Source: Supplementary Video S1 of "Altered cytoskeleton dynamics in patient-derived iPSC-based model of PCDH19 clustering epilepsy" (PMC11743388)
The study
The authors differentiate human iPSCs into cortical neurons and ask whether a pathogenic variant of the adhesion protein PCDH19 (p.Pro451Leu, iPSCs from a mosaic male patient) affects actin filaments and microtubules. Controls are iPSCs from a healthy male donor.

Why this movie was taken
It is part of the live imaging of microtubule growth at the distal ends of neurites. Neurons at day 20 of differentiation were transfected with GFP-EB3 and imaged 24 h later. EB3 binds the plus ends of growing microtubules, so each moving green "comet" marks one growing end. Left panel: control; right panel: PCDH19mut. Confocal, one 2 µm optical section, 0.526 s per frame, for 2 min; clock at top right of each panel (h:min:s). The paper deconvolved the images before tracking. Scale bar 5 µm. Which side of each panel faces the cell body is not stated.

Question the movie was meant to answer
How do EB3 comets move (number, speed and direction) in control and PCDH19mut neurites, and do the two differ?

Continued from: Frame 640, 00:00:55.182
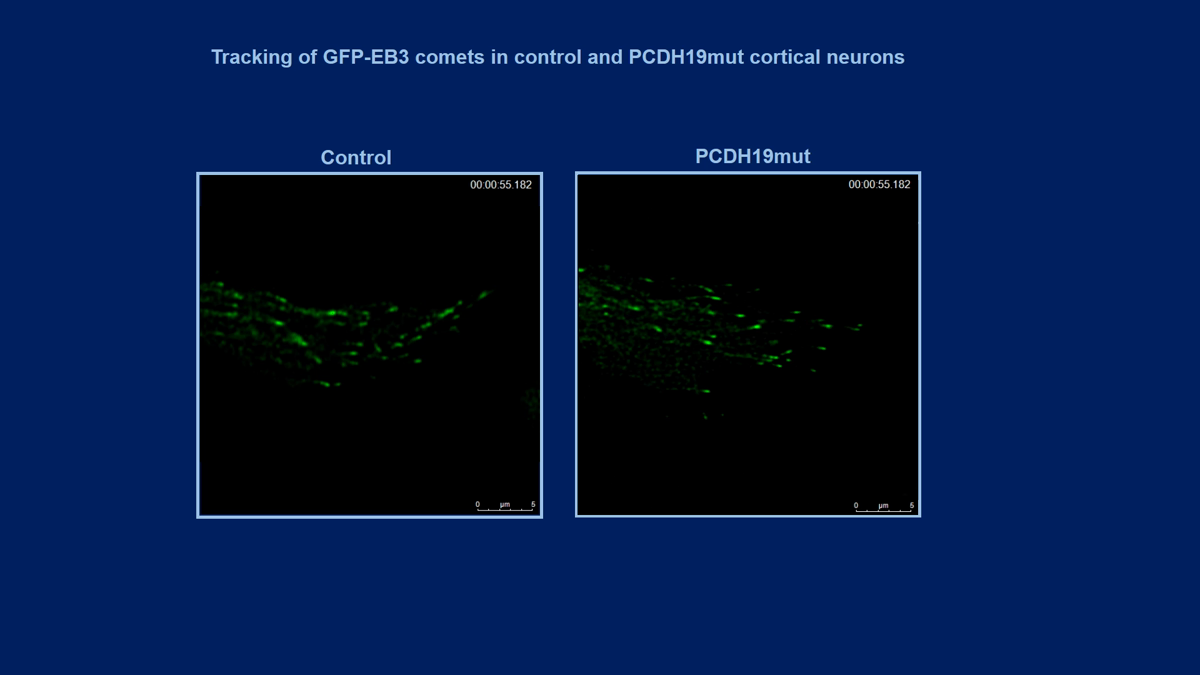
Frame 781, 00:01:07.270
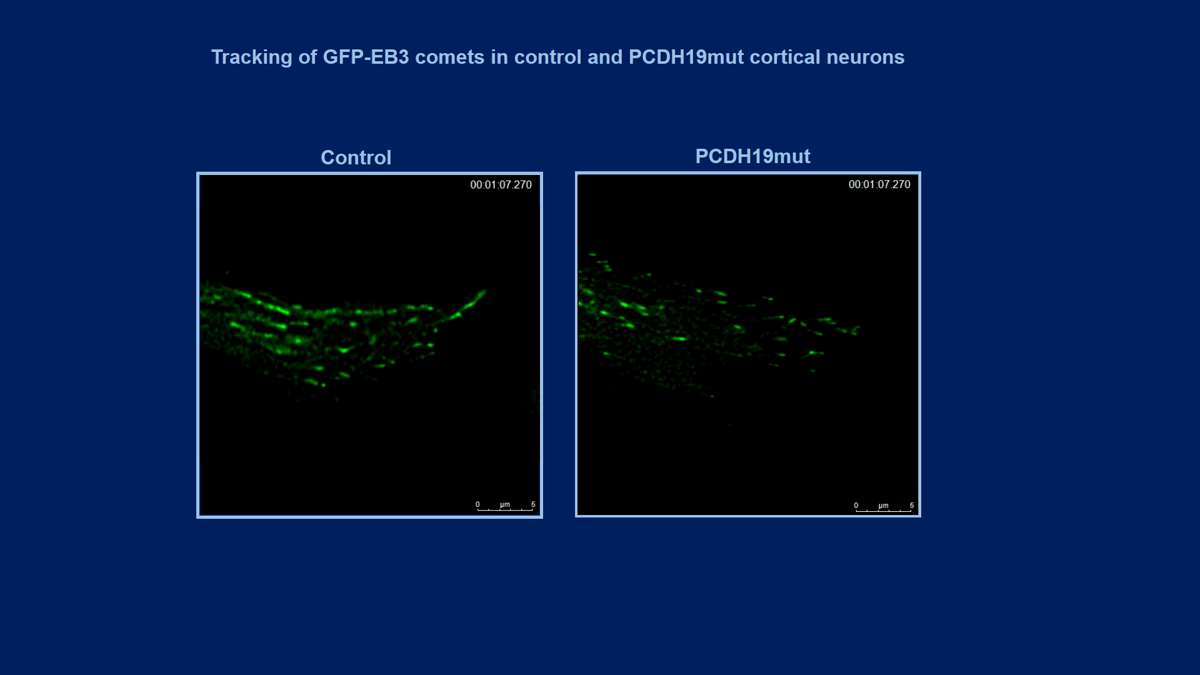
Control microtubules are piling up in the narrow extension: new ends keep arriving, but none reach the opening leader's position, and the stopping point now lies about 0.8 µm short of it. Over most of these 12 s the EB3 at the tip stays within about 0.3 µm, yet the spaced comets behind it close into an almost continuous streak. Because EB3 normally needs recent tubulin addition, its persistence suggests that fresh ends replace failing ones, or that slow growth is cancelled by rearward movement. Comets also line the adjoining margin toward the extension's base, where one apparent track advances about 2.5 µm in 8 s (0.3 µm/s), a likely supply route. In the control's shaft, by contrast, a bright comet runs back from the splayed end, covering about 3.6 µm from 59 s (0.45 µm/s), so plus-end-out polarity is dominant but not complete.

In the mutant fan, EB3 at the tip likewise persists within about 1 µm while other comets gather behind it. Its side protrusion thins out instead: of the two slow outer ends, one is lost by about 60 s and the other becomes a faint dot. The end nearer the base creeps only about 0.6 µm and dims at 65–67 s although the panel is bright, so growth there is faltering.

These contrasting fates could reflect local geometry, and outward growth with crowding at the tip occurs in both genotypes.

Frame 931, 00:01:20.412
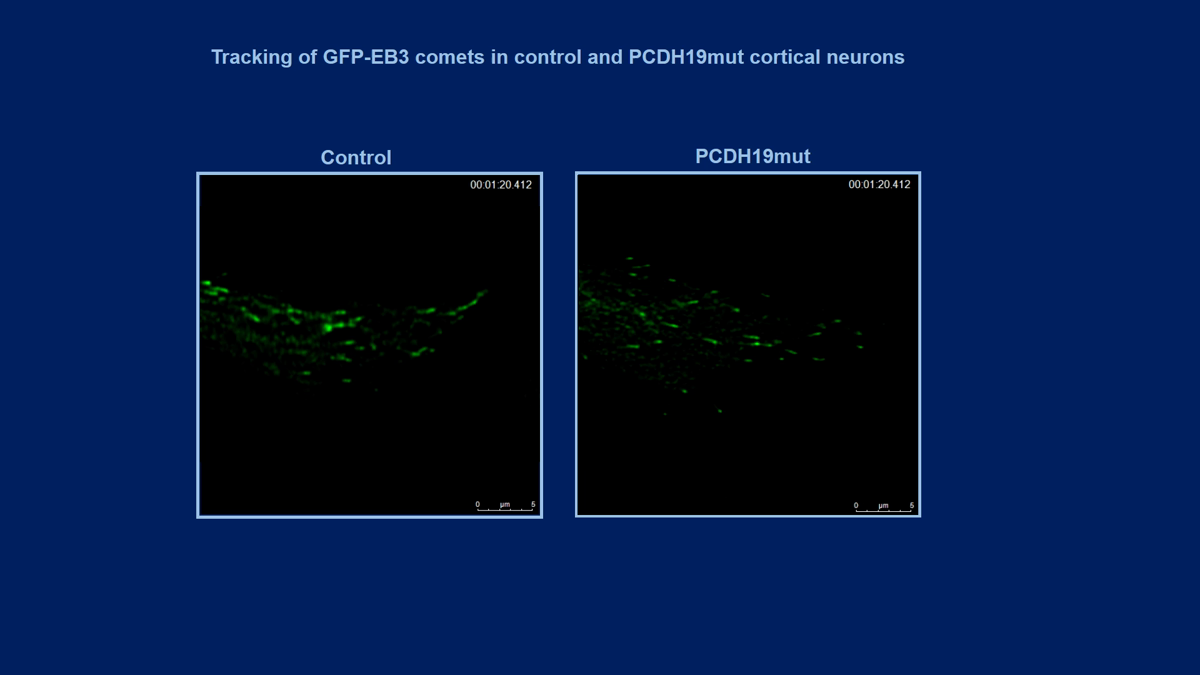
EB3 returns to the mutant's side protrusion, so the faltering there affected individual ends and did not close the route. The end near its base brightens again by 68 s and creeps about 1.5 µm outward by 80 s (roughly 0.1 µm/s), stopping short of where the previous faint dot lay. An EB3 spot in a second, smaller protrusion farther back along the margin is held almost in place from about 73 to 80 s. A third, between them, appears at about 77 s and creeps 0.4 µm. Slow advance at the edge fits resistance from membrane or flowing actin, neither of which is labelled.

In the control's narrow extension, the streak resolves into separate comets by about 74 s. The outermost stays bright in place until 78 s, then weakens, with others still queued behind it. The stopping point remains unbreached, and losing EB3 there probably means that growth is failing again, although the panel dims too. In the shaft, the reverse-growing comet continues to about 74 s, for more than 6 µm in all.

At the mutant fan's tip, one end runs 1–2 µm ahead of the others by 76 s (0.3 µm/s) and fades within about 0.3 µm of where earlier ends vanished, at 25 and 44 s. Its path therefore seems to have an end too, although many ends fail before reaching it. Both neurites still grow mainly outward, with no clear genotype difference.

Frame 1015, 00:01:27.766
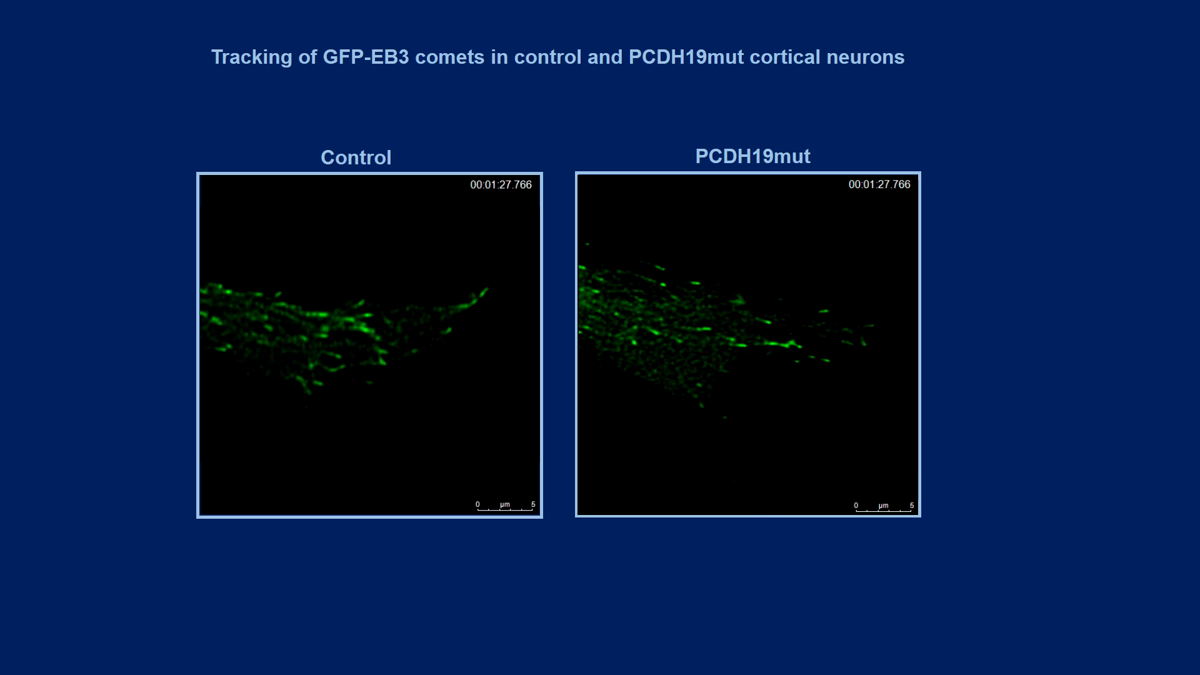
Microtubules that had slowed at the margin can apparently start growing again, so a pause there does not always end in collapse. In the mutant's side protrusion, the inner EB3 spot, which had crept only 0.4 µm in about 4 s, now advances about 1.8 µm in 7.4 s (0.25 µm/s), if it is the same end. The spot ahead creeps little further and fades by about 86 s, so the follower narrows the gap, as earlier followers did. At the fan's tip, a faint comet gains roughly 1 µm but remains about 1 µm short of the farthest point reached there.

In the control's narrow extension, a follower comes close to the tip by about 84–86 s and holds its EB3 there, replacing the weakened leader without passing the old stopping point. A second apparent track runs about 2 µm along the lower margin toward the extension (0.3 µm/s), a possible second supply route. Other control comets form a row curving toward the lower margin, so some microtubules probably bend away from the main bundle.

These speeds overlap, and the mutant's stronger speckle is again panel-wide flicker.

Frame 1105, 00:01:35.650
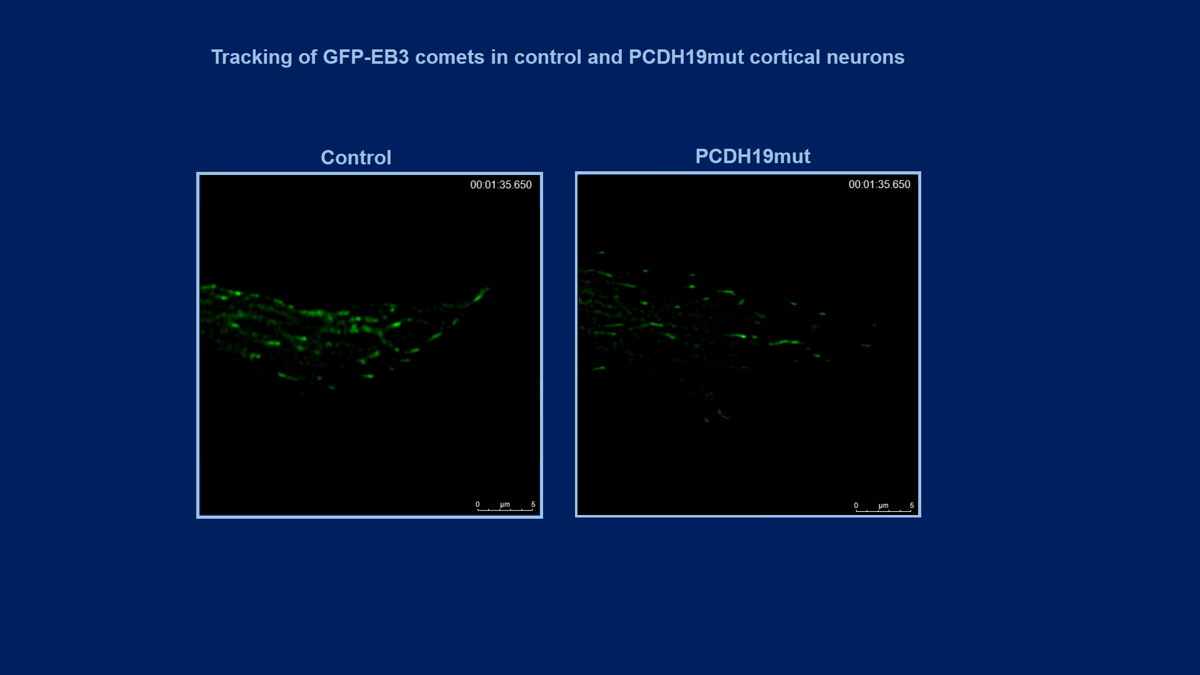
The control's lower margin now looks like a real supply route for microtubules, strengthening my earlier suggestion. By 95 s several spaced comets line it toward the narrow extension, and one apparent track covers nearly 3 µm in about 7 s (0.4 µm/s). At the extension's tip, the outermost EB3 weakens around 1 min 31–34 s while a brighter end just behind barely advances; EB3 then strengthens near the tip again without passing the old limit. Free growth along the margin and near arrest at its end fit local resistance better than scarce tubulin.

In the mutant's side protrusion, a new end enters from the base at about 88 s and grows nearly 3 µm at 0.45 µm/s, reaching where the faint leader lay. The end that had resumed growth takes a separate path beside it and advances only about 1.4 µm (0.2 µm/s). Fast and slow ends a micrometre or two apart suggest that each meets its own local resistance. An isolated upper-margin end creeps about 1.3 µm in 8 s, while EB3 at the fan's tip hardly shifts.

The mutant's lower speckle fades with its whole panel, so fewer visible spots do not show reduced growth, and speeds still overlap.

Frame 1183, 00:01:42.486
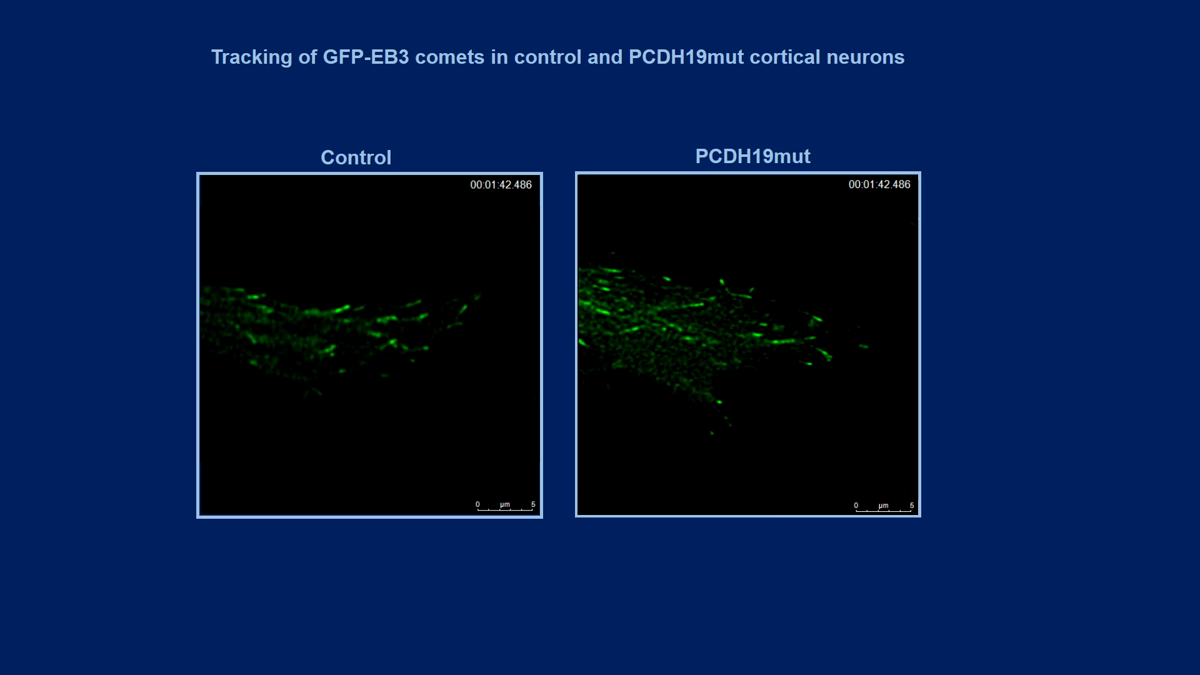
The control's narrow extension is losing its outermost growing ends faster than followers replace them. The farthest EB3 fades first, and the brighter end behind it then weakens almost in place, so by 102 s the outermost remaining dot sits roughly 0.7 µm short of the recent limit. Growth has probably failed at both ends, although a brief pullback of the tip is possible. Another comet inside the extension still advances about 1 µm in 2.6 s (0.4 µm/s), so the route remains open.

In the mutant's side protrusion, a faint dot lies about 1.4 µm farther out (0.2 µm/s, if it is the same end), while a bright new end occupies the base. At the fan's tip, the outermost end creeps about 0.4 µm and loses its EB3 at about 100 s, leaving ends on a neighbouring path about 1 µm behind in front by default. At the mutant's upper margin, two ends diverge after 98 s: one turns out to the edge and slightly back toward the shaft (0.2 µm/s), while the other bends outward, so the margin can redirect growth as well as stop it.

The mutant's final speckle is again panel-wide. Succession at the margins continues in both genotypes, with no clear difference.

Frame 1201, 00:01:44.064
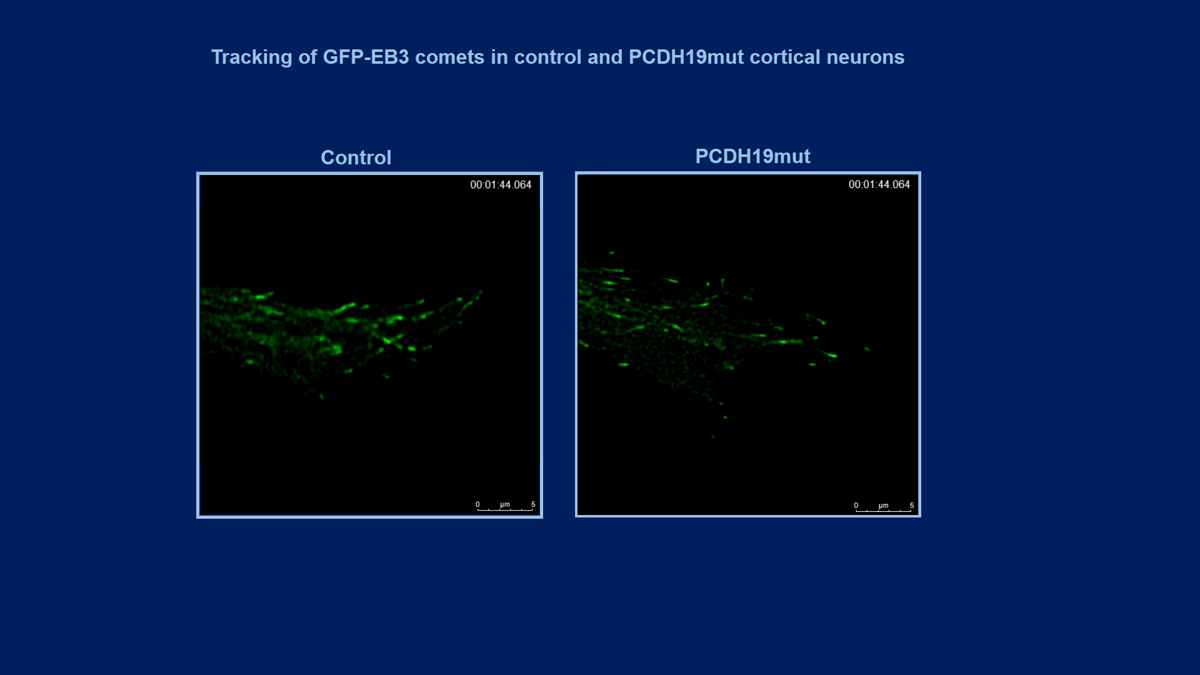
The control's narrow extension is refilling, so its recent gap was brief. Over 1.6 s the EB3 at its outer end shifts outward about 0.5 µm (0.3 µm/s) while the comet behind closes up, re-forming a row that still ends short of the old limit. The panel brightens, but that would not explain the forward shift.

In the mutant's side protrusion, the bright end at the base fades with almost no advance, while the dot ahead holds its place and brightens although the panel dims. A third faint dot creeps about 0.3 µm outward (0.2 µm/s). Ends within 2–3 µm therefore probably pause, grow and fail independently. Two comets also emerge in the mutant's lower array as its speckle fades, probably by resumed growth or entry into the section.

At the fan's tip, one comet advances about 0.6 µm (0.4 µm/s) and the outermost only half as far. Speeds still overlap between genotypes.

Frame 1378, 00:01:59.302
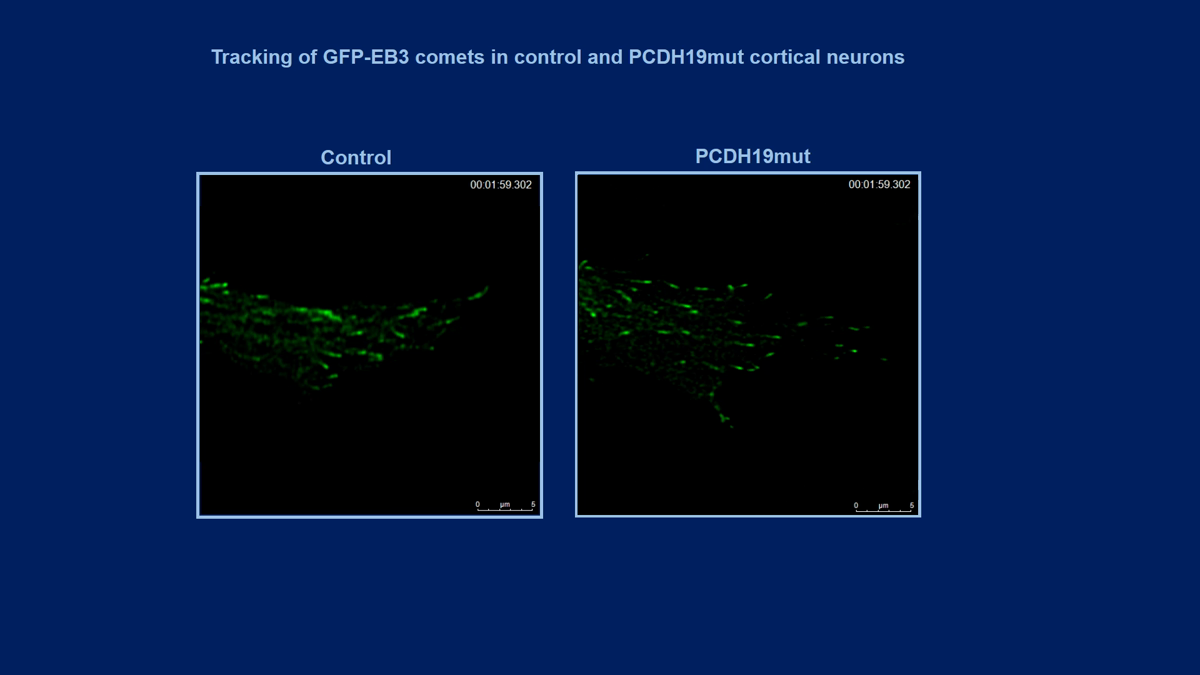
Microtubules refill the narrow spaces at both margins and are again held near the ends. In the control's narrow extension, the outermost EB3 gains about 0.5 µm by 1 min 51 s, returning close to its recent limit, then stays within about 0.1 µm for 8 s. Its persistence again suggests slow growth balanced by rearward movement, or replacement by followers. At the lower margin, several ends converge from about 1 min 48 s and splay into the corner; one apparent track runs at 0.3–0.4 µm/s.

EB3 in the mutant's side protrusion dims at 1 min 45–46 s, but its dots dim together and return within 2 s near the same places, so a shift of focus fits better than failed growth. The outermost end creeps on until about 1 min 50 s, roughly 1 µm beyond where the first leader was lost, then disappears. Meanwhile a new end enters from the base at about 0.3 µm/s. From 1 min 51 s the leading dot moves only about 0.6 µm, while others form a nearly continuous row behind it, as in the control's extension. At the fan's tip, the outermost EB3 gains about 1.2 µm by 1 min 52 s, then slows near the farthest point reached by earlier ends.

Over two minutes, growth is mainly outward, with slowing and replacement at the margins in both. No genotype difference is clear by eye; smaller differences in number or speed need tracking across many neurites.

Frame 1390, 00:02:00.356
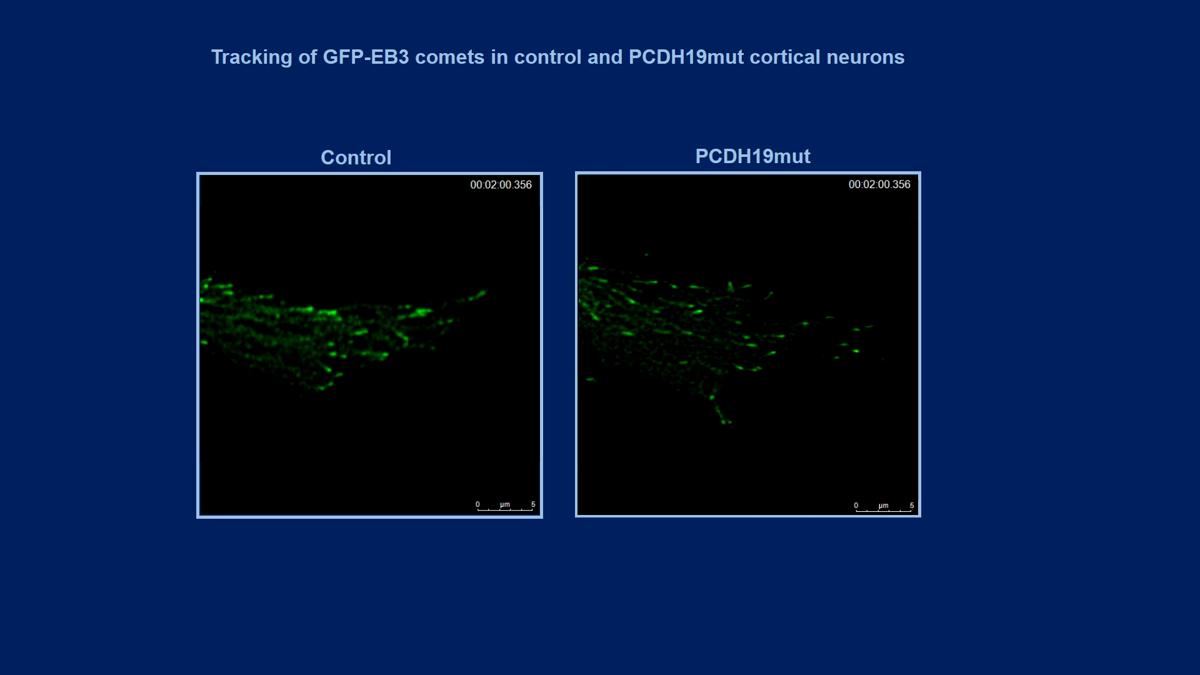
The outermost microtubules are still turning over as recording ends, while ends behind them keep growing. In the mutant's side protrusion, the faint outermost EB3 dot is no longer distinct, and the brighter end behind it shifts about 0.3 µm outward toward its place. At the fan's tip, the farthest comet fades over two successive frames almost without moving, while several others keep their EB3 and advance about 0.2-0.3 µm in 1.05 s. Because those neighbours stay bright, growth has probably failed at that one end, although it could have left the section.

In the control's narrow extension, EB3 stays at the tip within about 0.3 µm, so the limit holds to the end. A comet in the fan gains roughly 0.3 µm, matching the mutant's pace, though such short steps are near the measurement limit.

Advance, arrest and replacement thus continue in both neurites, and this final second gives no new evidence of a genotype difference.

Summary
Microtubules grow by adding tubulin at their plus ends, and GFP-EB3 marks the ends that are growing. In both neurites, dozens of ends advanced almost all toward the splayed, probably distal, side, typically at about 0.3 µm/s, and slowed at the margins. A few ran the other way, including a mutant comet at 44–52 s and a control comet at 59–74 s. In the control's narrow extension, a leader held its EB3 in place until about 37 s and weakened until 55 s. Later ends stopped about 0.8 µm short of it; EB3 there thinned by 102 s, then recovered and held to the end. In the mutant's side protrusion, one end slowed at 16 s and disappeared at 20 s, and the next moved back about 1.4 µm between 24 and 32 s. Growth faltered around 65 s, yet new ends kept entering, one at 0.45 µm/s. At the mutant fan's tip, ends reached at about 25, 44, 76 and 120 s the same farthest distance within about 0.3 µm and were lost there, while others failed earlier. Local resistance from membrane or actin, both unlabelled, probably halts individual ends while neighbours keep growing, so margins stay supplied.

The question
Partly. The movie shows how comets move: outward, with slowing and replacement at the edges, in both genotypes. Among clearly advancing, nearly straight tracks, median speed was 0.33 µm/s in each neurite (239 control, 187 mutant tracks; middle half 0.29–0.38 and 0.26–0.38), and only 3 and 5 ran in reverse. Such uniform polarity is typical of axons, whereas dendrites of human iPSC-derived neurons grow microtubules both ways [PMC11699562]; neurite identity here is still inferred. No clear genotype difference appears, but that is not evidence of equality. Comet number cannot be compared because panel-wide flicker and speckle change what is visible (compare the mutant at 20.5 and 95.7 s). One neurite per genotype and one donor per group cannot separate the variant from other variation; tracking many neurites, ideally with isogenic lines, is needed.

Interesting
1. Successive ends stop within about 1 µm in the control's extension and repeatedly vanish at nearly the same reach at the mutant's tip. I am confident of the repeated stops, but less so of their cause. Imaging EB3 with F-actin and membrane markers, then mildly disrupting actin, would show whether the barrier is actin, membrane or the extension's end.

2. A mutant end moved back about 1.4 µm between 24 and 32 s (up to 0.2 µm/s) while keeping its EB3. Actin flow in growth cones of other human iPSC-derived neurons is about 0.05 µm/s [PMC9917429], so retraction of the protrusion is likelier than flow alone; confidence is moderate, since this is one dot. Tubulin speckles imaged with actin, with and without myosin II inhibition, would separate transport from retraction.

3. The mutant's side protrusion was repeatedly re-entered, whereas the control's lower side extension showed no clear EB3 after about 27 s. Re-entry might stabilise a protrusion, or the control's may have retracted or left focus; confidence is low. Membrane-labelled volumes could relate entry frequency to protrusion lifetime in both genotypes.

